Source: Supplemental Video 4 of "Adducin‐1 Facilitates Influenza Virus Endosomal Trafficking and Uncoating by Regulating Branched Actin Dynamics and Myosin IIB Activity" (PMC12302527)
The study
ADD1 is an actin-binding protein that caps the fast-growing ends of actin filaments. The authors knock out ADD1 with CRISPR/Cas9 in cultured pig kidney cells (PK-15) and study virus entry, transport inside the cell and the actin cytoskeleton.

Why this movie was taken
It looks at endosomes in cells without virus. The living cells express GFP-RAB5 (green), a marker of early endosomes. There is no other colour. Top row: wild type (WT). Bottom row: ADD1 knockout (ADD1-KO). On the left is the wider view with a white box; on the right (a for WT, b for ADD1-KO) is the boxed area enlarged. Frames were taken 5 s apart for about 5 min; the printed clock, apparently h:min:s, runs from 00:00:00 to 00:04:55. The file holds more frames than were recorded, so some repeat or may be blended. Scale bars 10 µm, in the wider views.

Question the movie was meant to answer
How do RAB5-positive endosomes look and behave over time in uninfected cells with and without ADD1?

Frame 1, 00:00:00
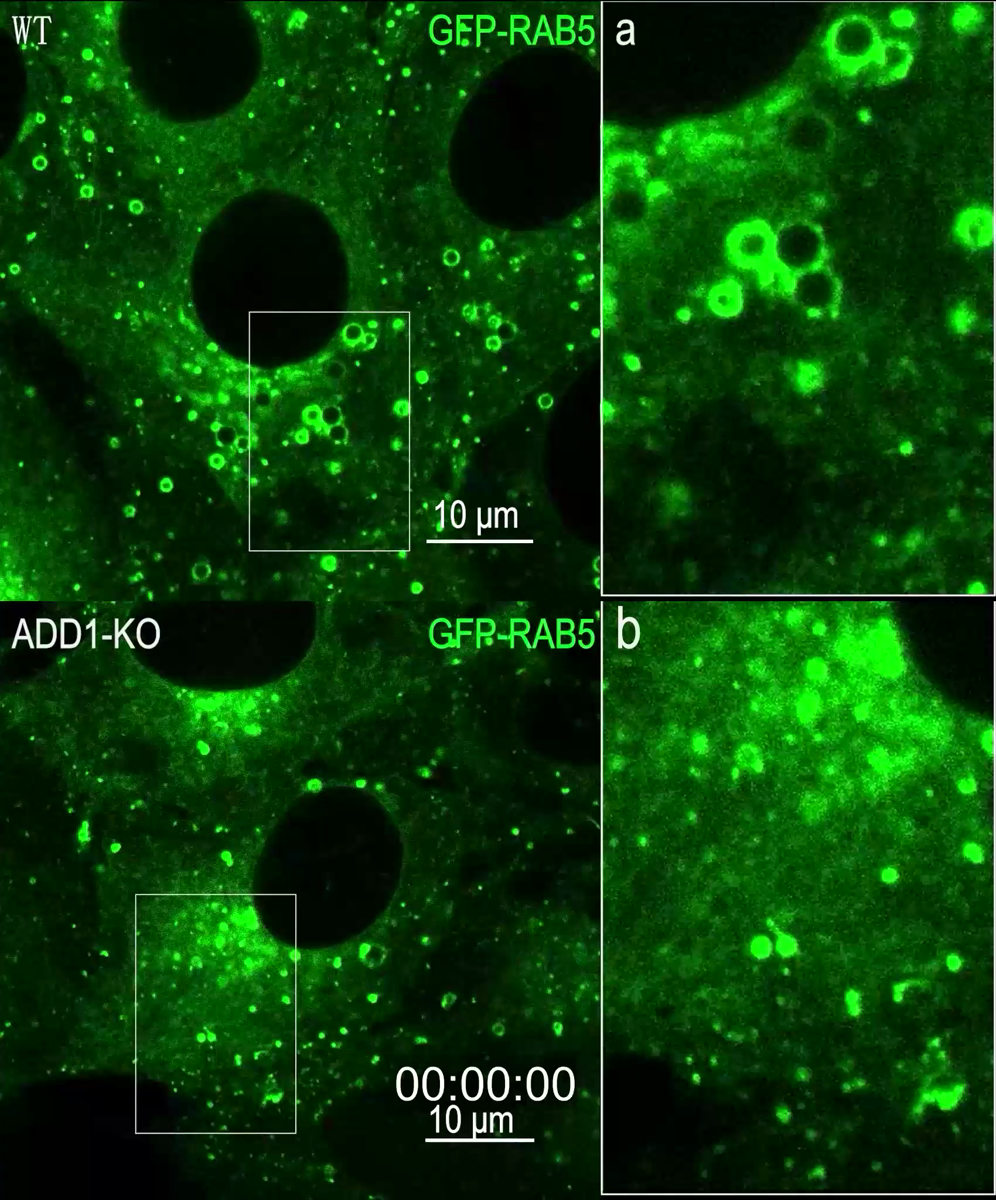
RAB5 is a small GTPase that, in its GTP-bound form, sits on early endosomes and recruits tethers and lipid kinases that let incoming vesicles dock and fuse. Endosomes then mature by exchanging RAB5 for RAB7. Short branched actin filaments also form on endosomes in other cells, helping to shape, move and divide the membrane. ADD1 caps the fast-growing filament ends, so its loss could alter this actin, or the cortical actin that new vesicles must cross. The movie asks whether that changes endosomes even without virus.

At the start, wild-type cells carry many small endosomes plus enlarged ones, up to about 2 µm across, whose RAB5-coated membrane surrounds an unlabelled lumen. Several touch in a cluster near the nucleus, some with thick RAB5 coats and neighbours with thin, patchy ones, possibly at different stages of maturation. Touching may mean tethering, but fusion is not yet shown. Knockout cells hold mostly compact endosomes without a resolvable lumen, a dense RAB5-rich cloud beside the nucleus, and a few irregular or curved structures; rings are rare but present. The diffuse signal is probably cytosolic RAB5 plus unresolved vesicles. Because excess RAB5 itself can enlarge endosomes, differences in expression could contribute to this contrast.

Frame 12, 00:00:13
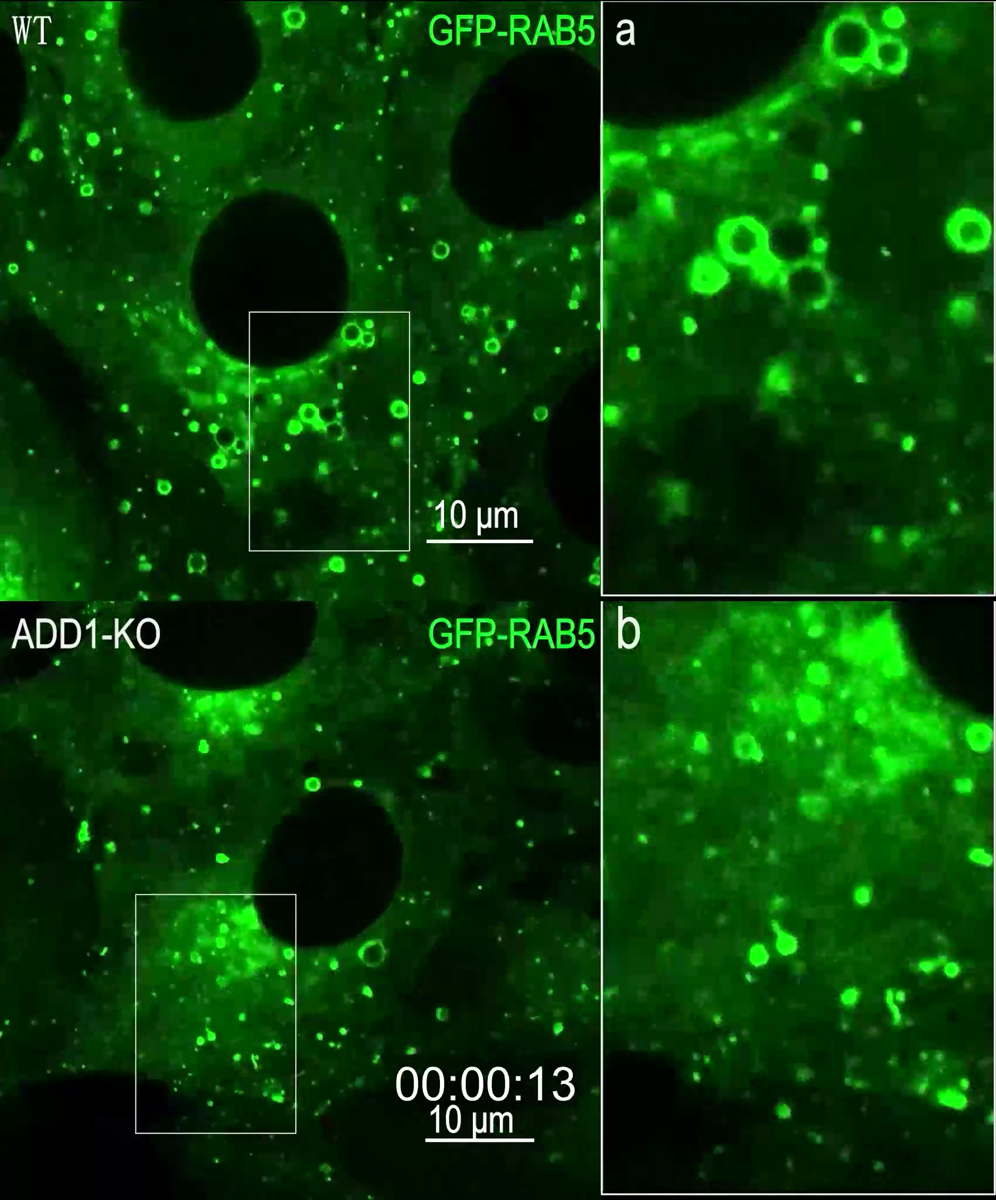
Over these 13 s, the wild-type endosomes stay in contact without merging. The thickly coated endosome keeps its own lumen beside its thinly coated neighbours, which fits stable tethering, or simply crowding, rather than fusion in progress. Several small RAB5 spots now lie along the outer side of the thin-coated pair, where there was only patchy coat before. They are probably small vesicles arriving, though RAB5-rich patches on the large membranes could look similar. The smaller thick-coated endosome loses its visible lumen, perhaps only by shifting in focus.

In the knockout, one of two adjacent compact endosomes carries a thin RAB5-positive stalk, about 1 µm long. It was already present at the start as a faint link to a small spot, and it is simply clearer now. Elsewhere, such tubules are pulled out by motors and coat proteins to sort cargo, and branched actin helps cut them. Delayed cutting without ADD1 is possible, but one stalk cannot show it. Nearby curved and irregular structures also change shape, so the knockout endosomes remain dynamic.

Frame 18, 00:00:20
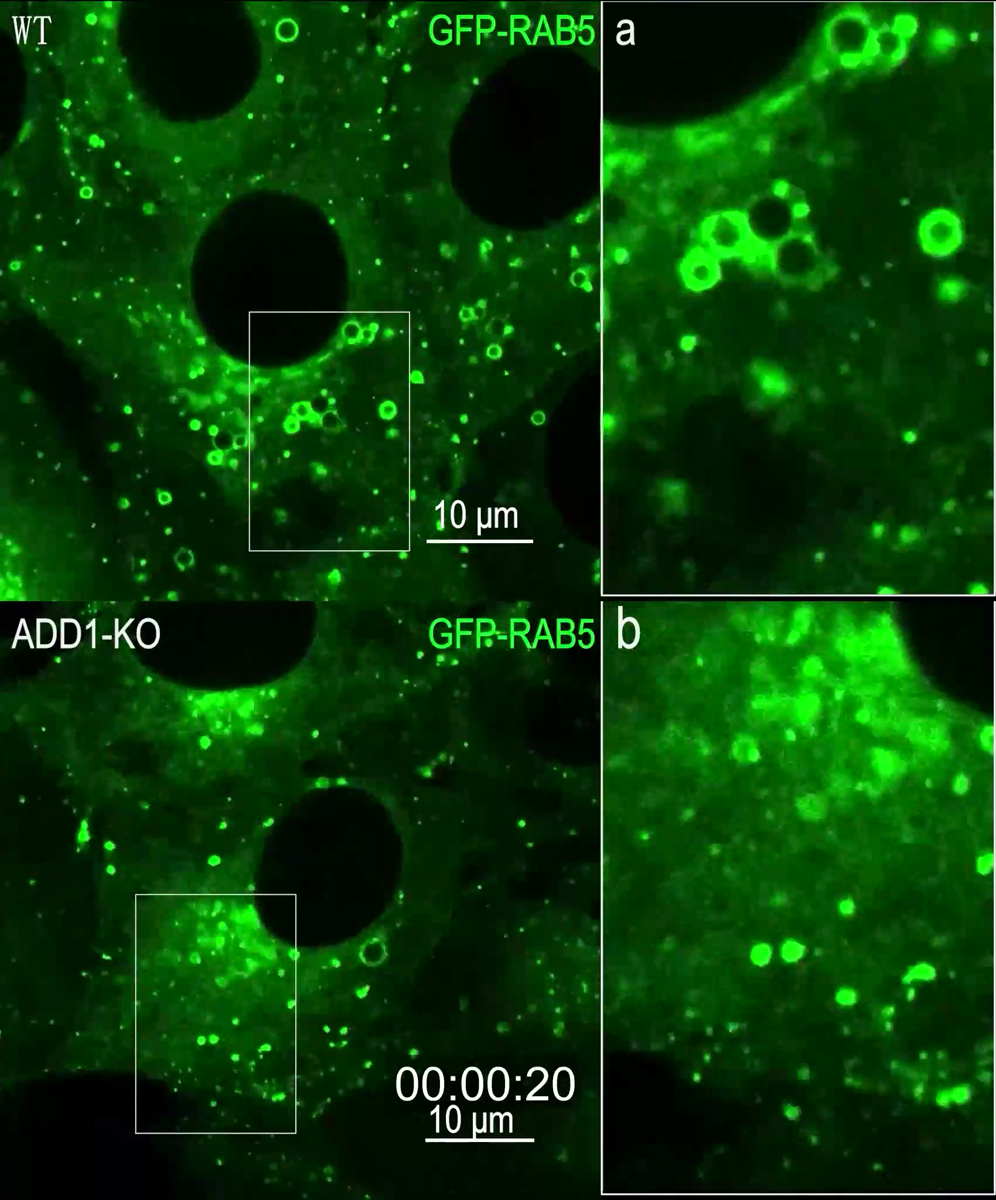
Wild-type endosomes remain tethered or crowded without fusing: all four near the nucleus draw closer together, yet each keeps its own lumen. The smaller thick-coated endosome shows its lumen again, so its earlier loss was probably a focus change. Small RAB5-positive bodies still sit against the outer rim of one thin-coated endosome and shift with it. That favours attached vesicles or coat patches over chance passers-by, but none is seen to merge. A separate large endosome travels about 1 µm toward the cluster, perhaps carried by a motor or by cytoplasmic flow.

In the knockout, the endosome's stalk is gone by clock 15 and the pair stays round and separate. The tubule either retracted, was cut or left focus; no departing fragment can be identified. Its short life weakens the delayed-cutting idea for this endosome. By clock 20 the nearby curved structure has also disappeared, leaving compact and elongated bodies, so knockout endosomes still remodel within seconds.

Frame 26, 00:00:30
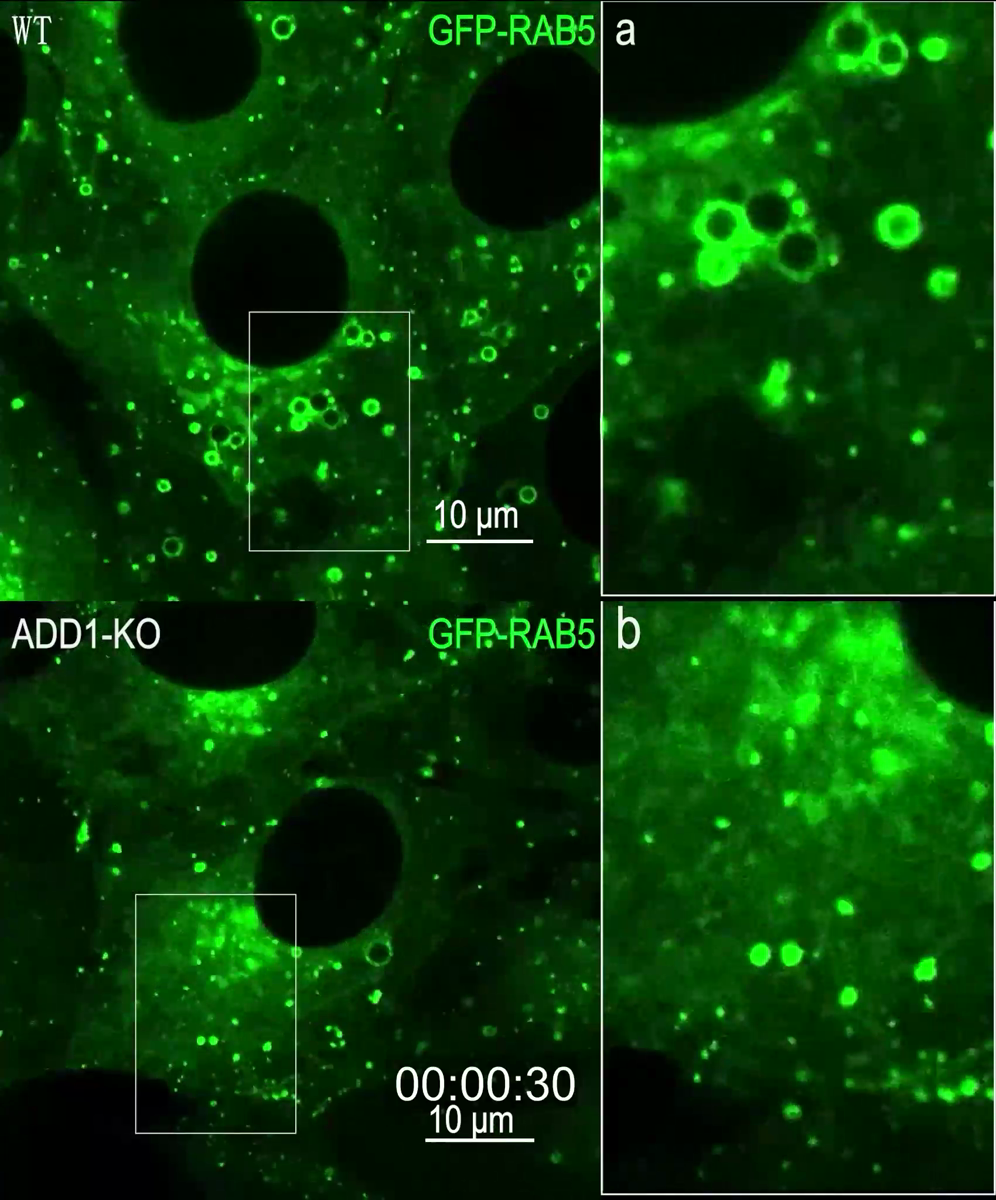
The wild-type endosomes keep moving and packing together without a demonstrable merger. The lone large endosome moves about 1.5 µm closer to the cluster, by a bent path and mostly in the last 5 s. Intermittent motor pulling could do this, as could drift in crowded cytoplasm. The smaller thick-coated endosome swings beneath its thick-coated neighbour and loses its visible lumen again. Because the neighbour keeps its own lumen, overlap or tilting out of focus is more likely than fusion. The small RAB5-positive bodies stay on the rim of the thin-coated endosome, which strengthens the case for stable attachment, while an irregular endosome nearby becomes two-lobed, either by reshaping or as two touching bodies.

In the knockout, the two compact endosomes barely move and stay separate, with no new stalk. The elongated body beside them shortens into a compact one within the first 5 s, and small RAB5 spots near the cell's edge rearrange. Knockout endosomes therefore differ from each other in mobility, so this pair's stillness cannot be assigned to ADD1 loss.

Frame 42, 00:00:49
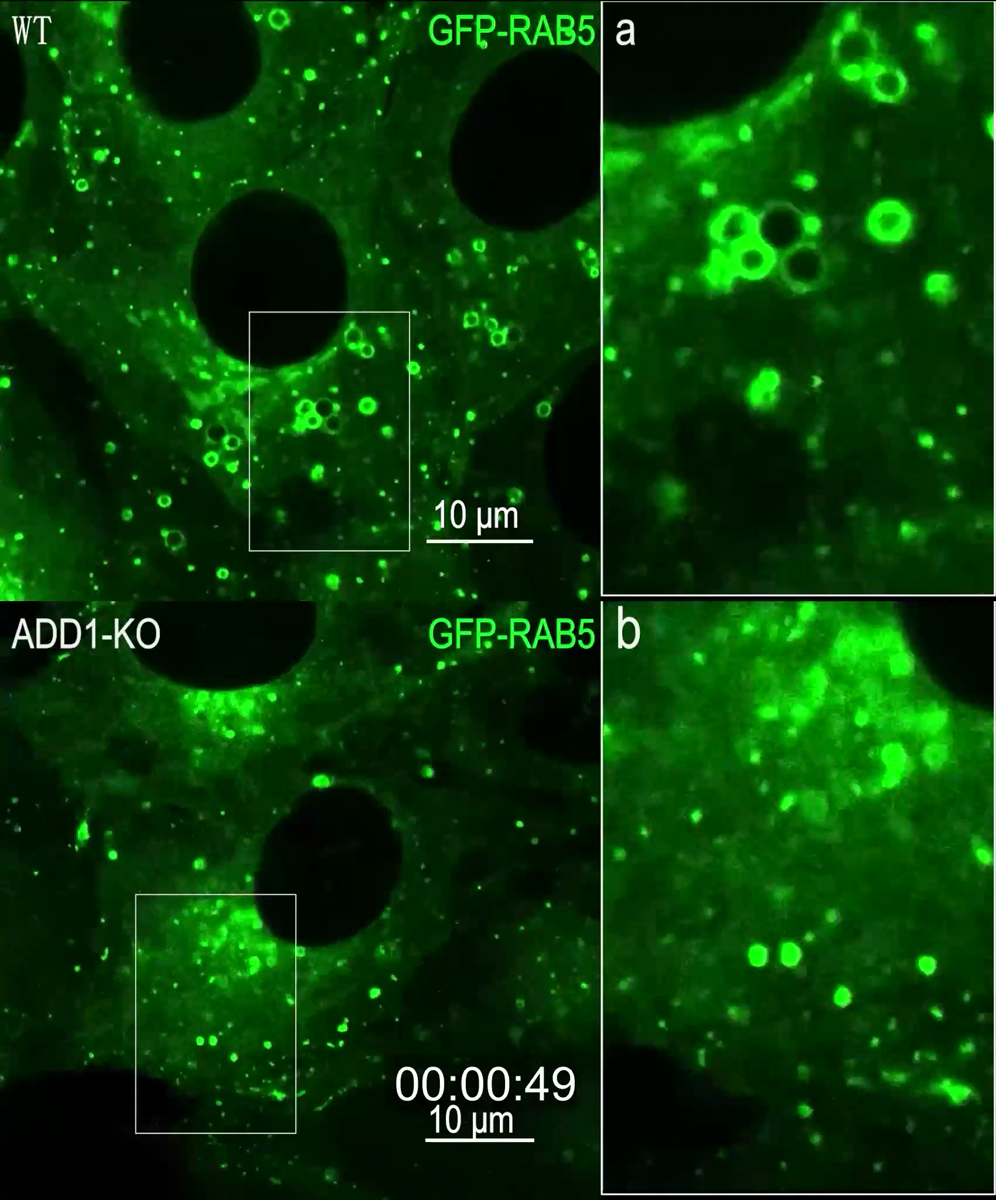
The wild-type endosomes touch without merging. By clock 39 a thick-coated ring with a clear lumen lies tight beneath the larger thick-coated endosome. Its origin is uncertain: the smaller thick-coated endosome may have shifted by about 0.8 µm and come back into focus, or the RAB5-rich mass that lay between the endosomes may have resolved into a ring, because an irregular body remains where the smaller one had been and fades towards 49. By clock 49 one thin-coated endosome has also closed in on the new ring, yet all four lumens stay separate. Contact alone is therefore not enough for fusion on this timescale. The small rim bodies hold on until about clock 43, then rearrange: the outermost is gone and one lies clear of the membrane. Their attachment thus looks reversible rather than stable, although loss from focus or fusion is possible. The lone large endosome stalls, which fits intermittent transport.

In the knockout, the compact pair again stays put and separate, while the one large ring beside the nucleus disappears, probably out of focus. A few larger bodies become distinct within the RAB5-rich cloud, by clustering, growth or a shift into focus, so this does not yet show enlargement.

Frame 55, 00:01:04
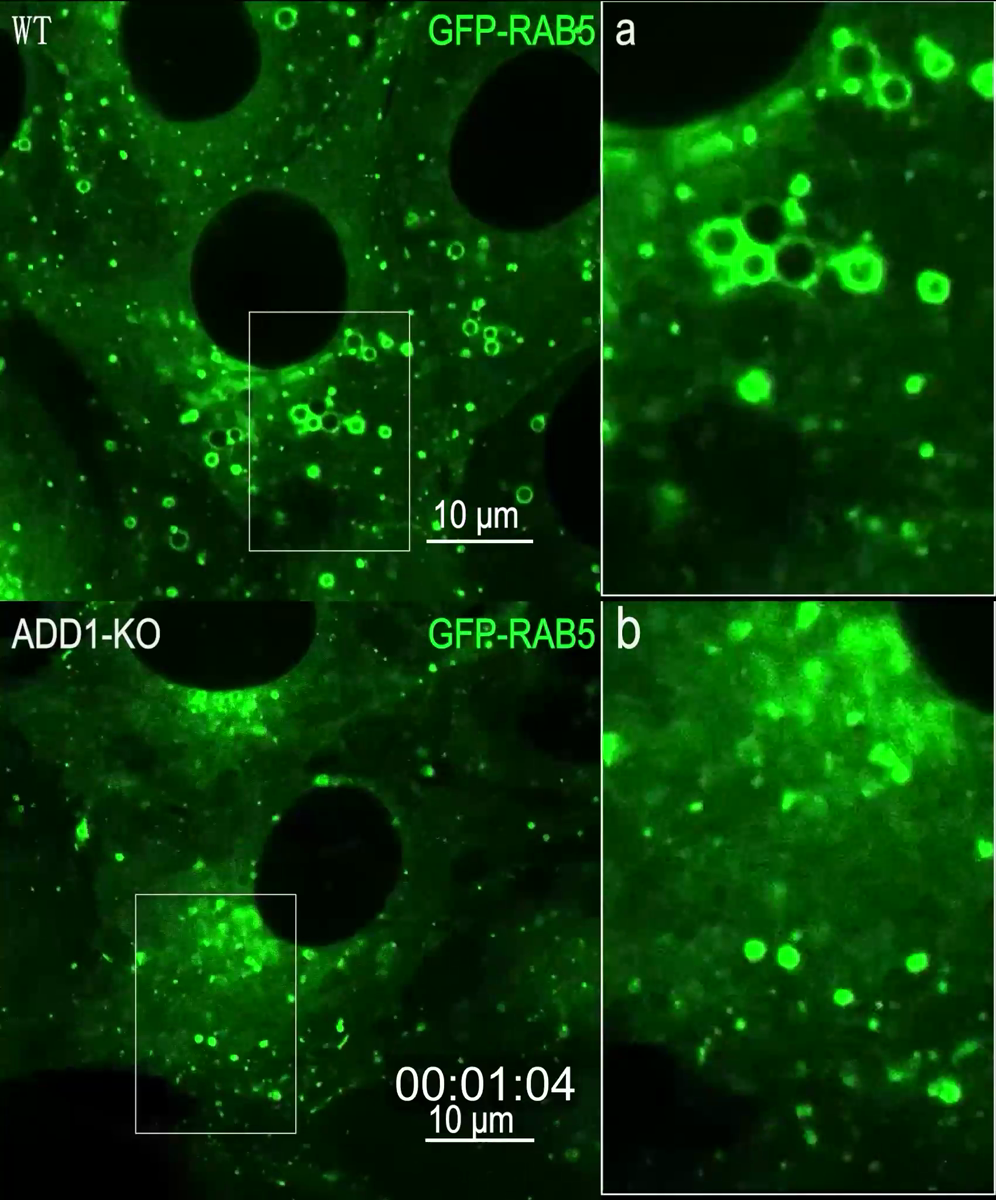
The wild-type endosomes make and break contacts within seconds, so touching is reversible here as well as insufficient for fusion. By clock 57 a smaller endosome meets the lone large one; by clock 60 they have parted, each intact. The large one then resumes its move and by clock 64 reaches the cluster, its coat drawn toward a thin-coated neighbour. That point could be membrane under tension from a tether or motor, or a small vesicle between them; both lumens remain separate. RAB5 spots line the thin-coated rims again, as expected if attachment is reversible.

The two-lobed endosome becomes a single round body by clock 57 and stays so. This is the best candidate yet for fusion, but rounding up of one irregular endosome, or rotation of two overlapping ones, would look the same.

In the knockout, the compact pair still neither fuses nor travels far. An elongated body near the cell's edge becomes compact, and bodies within the RAB5-rich cloud rearrange, without clear enlargement.

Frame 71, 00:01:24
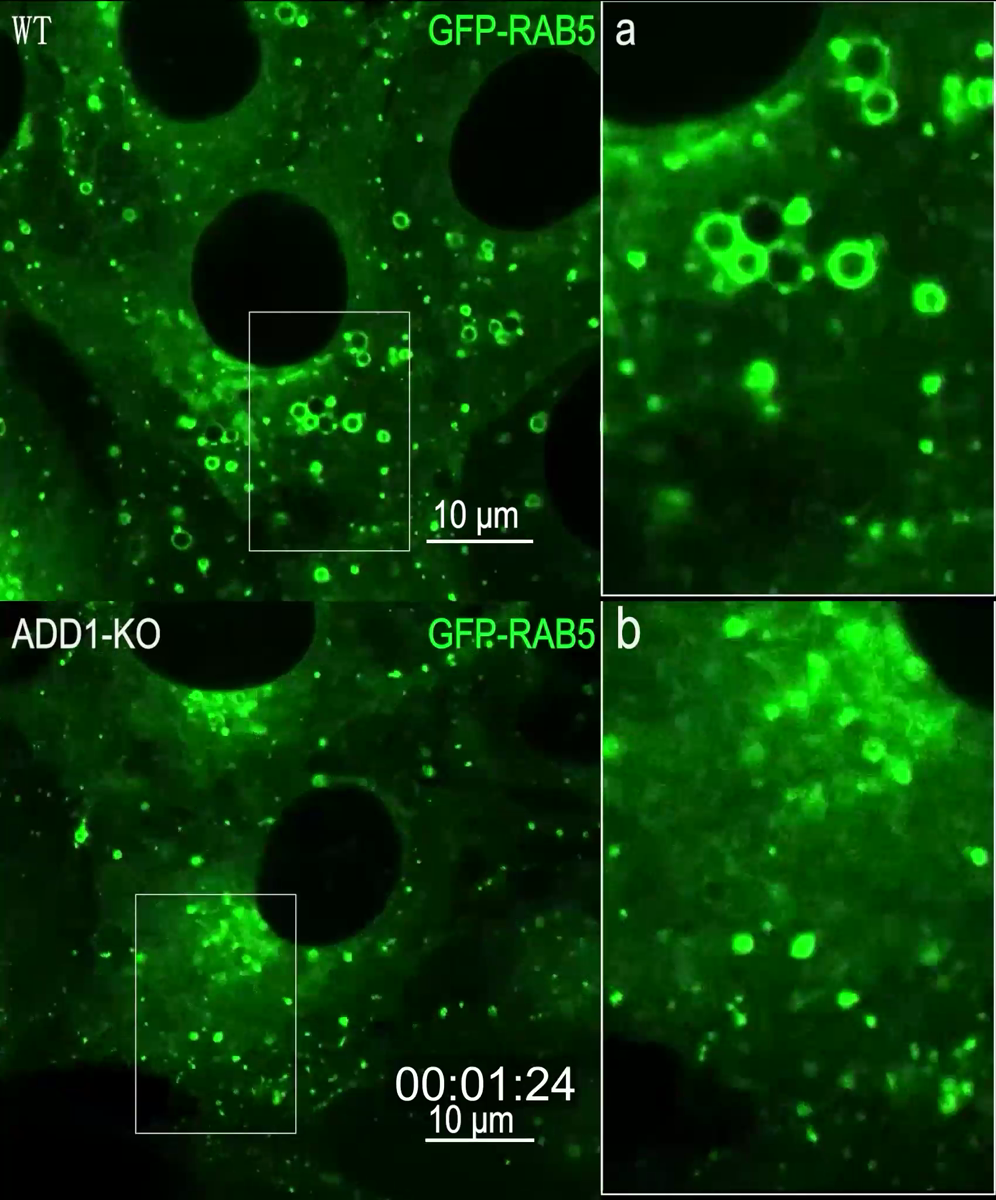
Wild-type endosomes again touch and let go, but two small ones give a new fusion candidate. Two RAB5-rich bodies beside a thin-coated endosome join into a dumbbell by clock 70, stay elongated until clock 80, and form one compact body by clock 84. RAB5-driven fusion fits this order, but rotation of an overlapping pair remains possible. The lone large endosome loses its drawn-out point by clock 70 and ends rounded, with a clear lumen and a gap to the cluster. A RAB5 spot stays on the thin-coated neighbour's rim, so the point was probably a transient tether or small vesicle between them. The four large endosomes still keep separate lumens.

In the knockout, the compact pair moves apart by about 1 µm, almost all in the last 5 s. Its long stillness was therefore a pause, as in wild type, not fixed anchoring. A small ring with a lumen becomes visible in the RAB5-rich cloud, perhaps by a focus shift, and a larger body near the cell's edge gives way to several spots, by splitting or dispersal.

